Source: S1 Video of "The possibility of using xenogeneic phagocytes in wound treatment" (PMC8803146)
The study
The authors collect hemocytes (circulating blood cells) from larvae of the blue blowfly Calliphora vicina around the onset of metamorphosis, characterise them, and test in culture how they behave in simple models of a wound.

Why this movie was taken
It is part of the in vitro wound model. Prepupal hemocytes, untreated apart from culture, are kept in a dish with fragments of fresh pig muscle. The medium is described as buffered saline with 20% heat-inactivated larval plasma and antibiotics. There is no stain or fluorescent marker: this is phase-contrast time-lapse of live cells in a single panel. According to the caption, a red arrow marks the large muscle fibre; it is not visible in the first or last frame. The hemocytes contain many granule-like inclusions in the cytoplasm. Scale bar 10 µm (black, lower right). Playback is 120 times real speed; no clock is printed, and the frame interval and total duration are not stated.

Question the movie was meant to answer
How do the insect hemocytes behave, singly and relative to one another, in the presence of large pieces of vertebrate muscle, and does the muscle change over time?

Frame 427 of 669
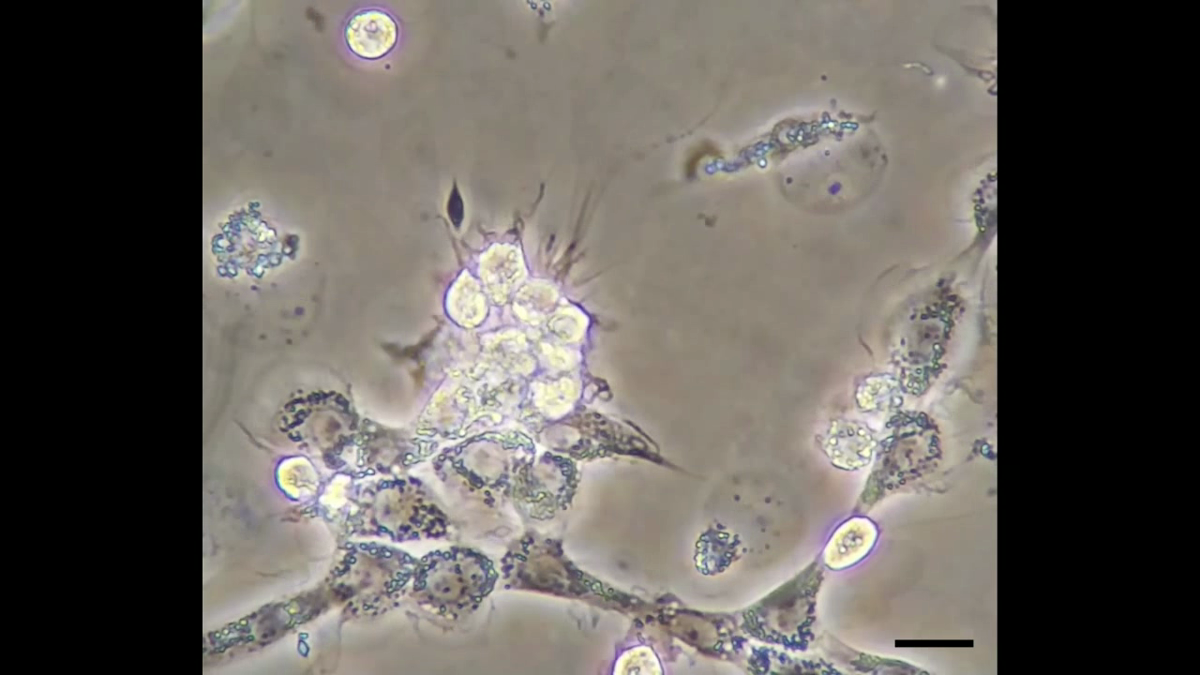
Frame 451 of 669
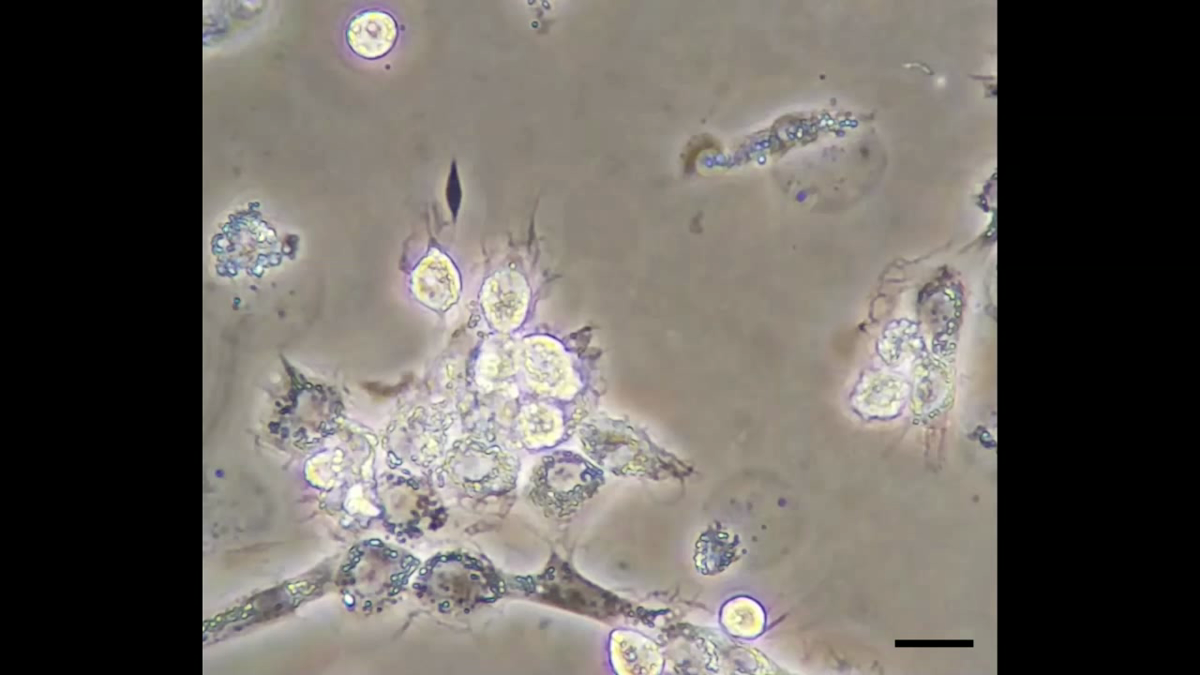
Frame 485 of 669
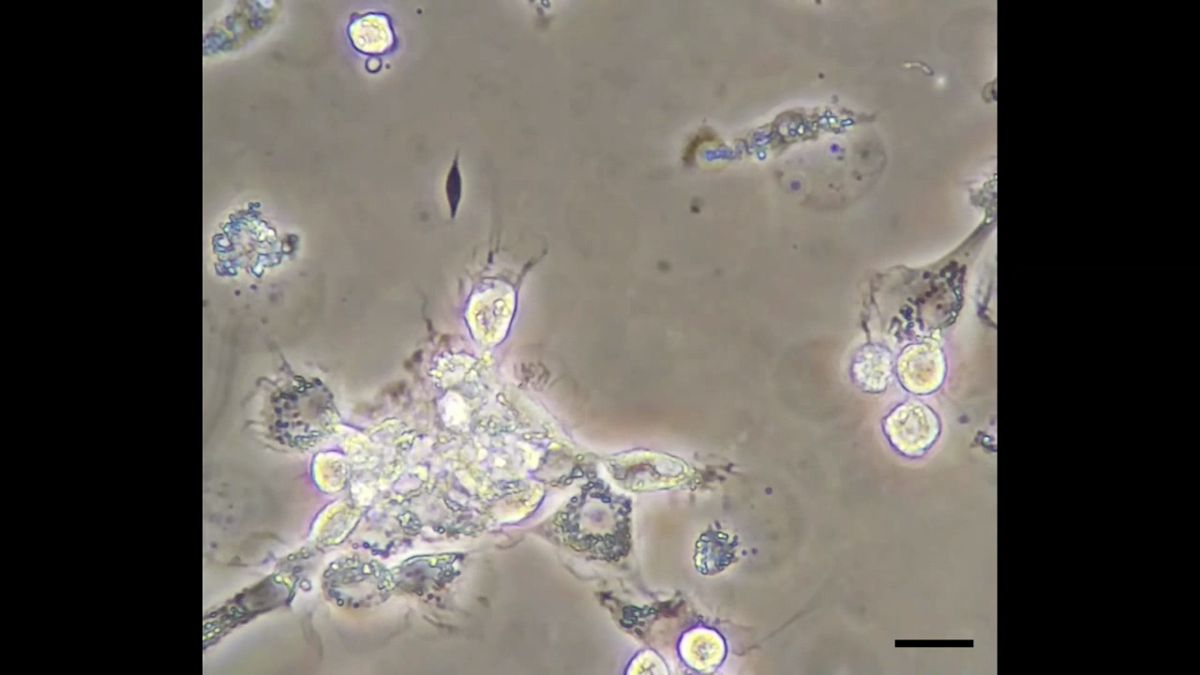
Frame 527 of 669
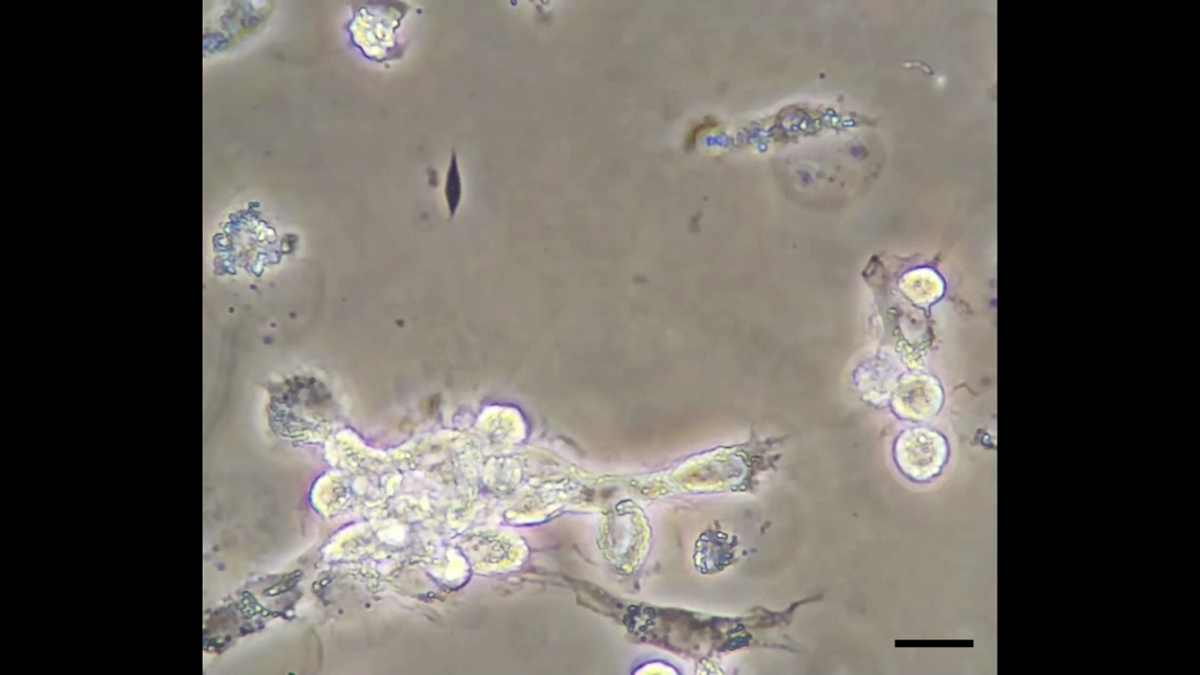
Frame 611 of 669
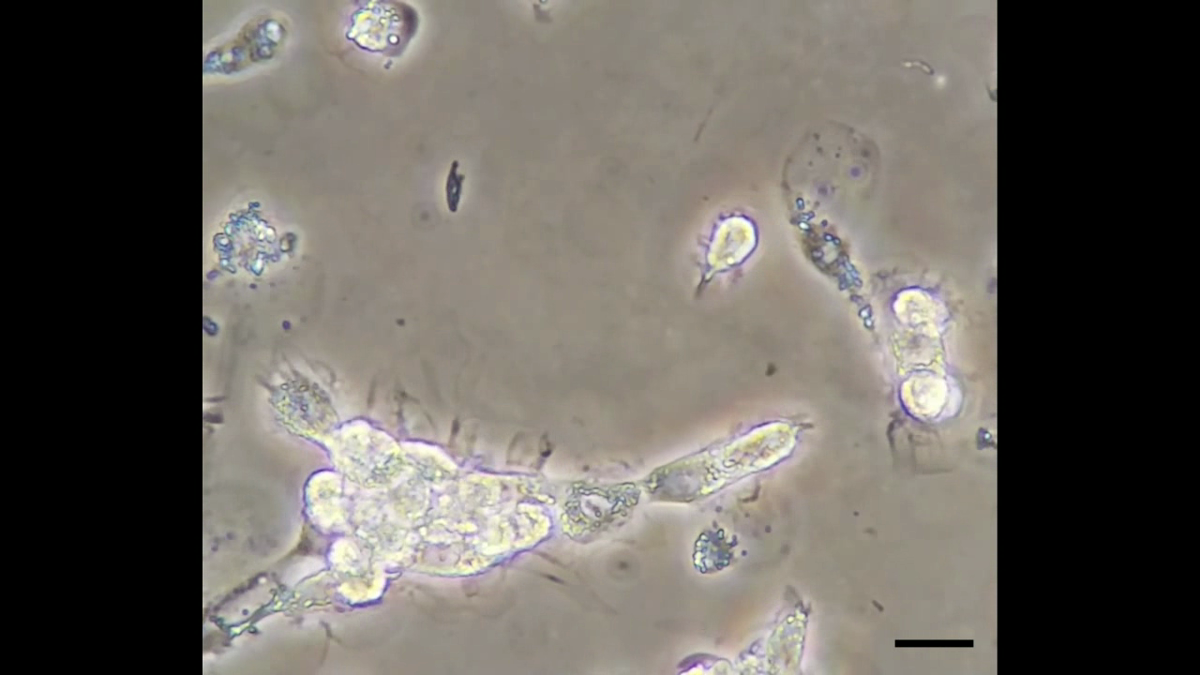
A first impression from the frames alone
A small dark body shortens, then turns into a pale-centred body with a tail. Seen: the body stays at nearly the same spot as a sharp dark spindle from about 427 to 554, becomes a short polygon by 573-592, and by 630-669 is a tiny oval with a paler centre, a bright outline and a single tail. Inference: this is a change of state (contraction, rounding or swelling) in something with a cortex, not inert debris. Calliphora and related flies are known to have thrombocytoids that yield anucleate cytoplasmic fragments, so a platelet-like fragment ending its life is possible. A very small hemocyte is also possible.

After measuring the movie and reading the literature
Tiny fly-blood-cell fragment shrinks and turns pale
One small, dark, granule-free spindle that crawled away from a clump of blowfly blood cells stayed in one place for over a hundred frames, then shortened and became a pale blob on a dark stalk; it is probably a blood-cell fragment or very small cell that rounded up or degenerated.

What cannot be tested comes first: there is no stain, so absence of a nucleus, cortical contraction and death remain inferences, and the body was not seen leaving a parent cell.

What is seen is real. Among large granule-packed blowfly hemocytes lie a few small, smooth, dark spindles. The flagged one is absent at frame 413, appears beside the cell clump at 415 already formed, crawls away through spindle, rhomb and triangle shapes, and parks by about 427. It then stays a 7.4 by 1.7 µm spindle with flickering tips, dark in 65 of 65 frames. It lengthens at 561-569 and shortens to about 4.8 µm by 577. From about 609 a knob forms, later a stalk on a thin neck, while the other part turns pale. The pale state flickers until 639 and is present in 15 of 15 frames from 641. Focus is an unlikely cause: a dead clump and a dust spot remain in view, the clump softening by only 7%, although its correlation with a reference frame drops near the time of collapse. By eye matching to the timed panels of Fig 5, a frame is about one minute.

How general is it? The whole sequence occurs in 1 of 4 spindles followed. Spindles A and B stay dark (pale in 1 of 48 and 0 of 33 frames). Body C switches between pale and dark without a stalk. The flagged body itself was pale at 425 and recovered. Pale therefore most likely means thicker and less spread, and degeneration is only about as likely as rounding. The first reader was right that this is a change of state in something living rather than debris; a platelet-like fragment ending its life is possible but unproven.

A hemocyte fragment is the most probable identity: no granules, no visible nucleus, thread-like tips. A tiny cell remains possible, and a contaminating organism is unlikely but not excluded.

The source paper never mentions these bodies, though they lie unlabelled in Fig 5B and in Fig 1A, where muscle is not described; they are probably not a response to muscle. The nearest paper opened films anucleate motile spindles pinching off in Drosophila; Zaprionus fragments gather at wounds, and thrombocytoids are listed for C. vicina. What is left as new is the ending of one body in one movie, with no repeat in S2 (sampled) and no possible test in S3.

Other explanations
1) Very small nucleated hemocyte, 0.2. For: autonomous movement. Against: 7.4 x 1.7 µm, uniformly dark, no nucleus visible though neighbours' nuclei show. No DNA stain.
2) Reversible rounding, not death, 0.5 as a version of the main explanation. For: frame 425, flicker at 611-639, body C. Against: pale 15 of 15 frames from 641, persistent stalk.
3) Contaminating protozoan or other organism, 0.1. For: spindle shape, free gliding. Against: triangular and rhomboid shapes with thread-like tips, surface-sterilised larvae and antibiotics, similar bodies in Fig 1A. Fig 1A does not exclude an organism carried by the larvae.
4) Pig muscle debris or crystal, under 0.03. Against: crawls, extends tips, no striations; present in Fig 1A without mention of muscle.
5) Focus shift or drift, under 0.05. For: clump softens 7% and its correlation drops near 577-583. Against: clump unchanged by eye, dust constant, body gains new parts (neck, stalk) and changes outline frame by frame.
6) Compression or decoding artefact, under 0.02. Against: continuous over dozens of frames.

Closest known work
NEAREST: PMC5687758 (opened): anucleate type-II nematocytes in Drosophila falleni and D. phalerata; small motile spindles, filmed pinching off a nucleated parent. Same: spindle, movement, shape change. Differs: genus, DNA stain there, long tubulin projections; no ending described in the passages read.
PMC10768004 (opened in passages): Zaprionus indianus giant hemocytes release anucleated fragments that gather at wounds, compared with platelets. Differs: species; no collapse sequence in passages read.
PMC8342708 (opened in passages): lists thrombocytoids among C. vicina larval hemocytes, after Zachary and Hoffmann; no film of fragments in passages read.
PMC4479215, PMC11011451: search hits, not opened. Classic Calliphora thrombocytoid papers are recalled, not opened; they may already describe such fragments.
LEFT AS NEW: only the ending, in one unstained body.

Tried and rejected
Focus or drift: not supported as the cause, with the small clump changes noted. Pinching off from the cell process at 401-413: unsupported; that process is still there at 415-417 and the source is unseen. My earlier wording that the pale stalked state lasts from about 613 was too strong: it flickers until 639 and is steady only from 641. Pale centre as a sign of death: rejected, since it reverses (425; body C). Census of all spindles by detector: too contaminated by granules and cell edges. Same ending in other spindles: 0 of 3. In S2 and S3: not found or not testable. Six literature searches on hemocytes and cytoplasts gave no film of this ending.

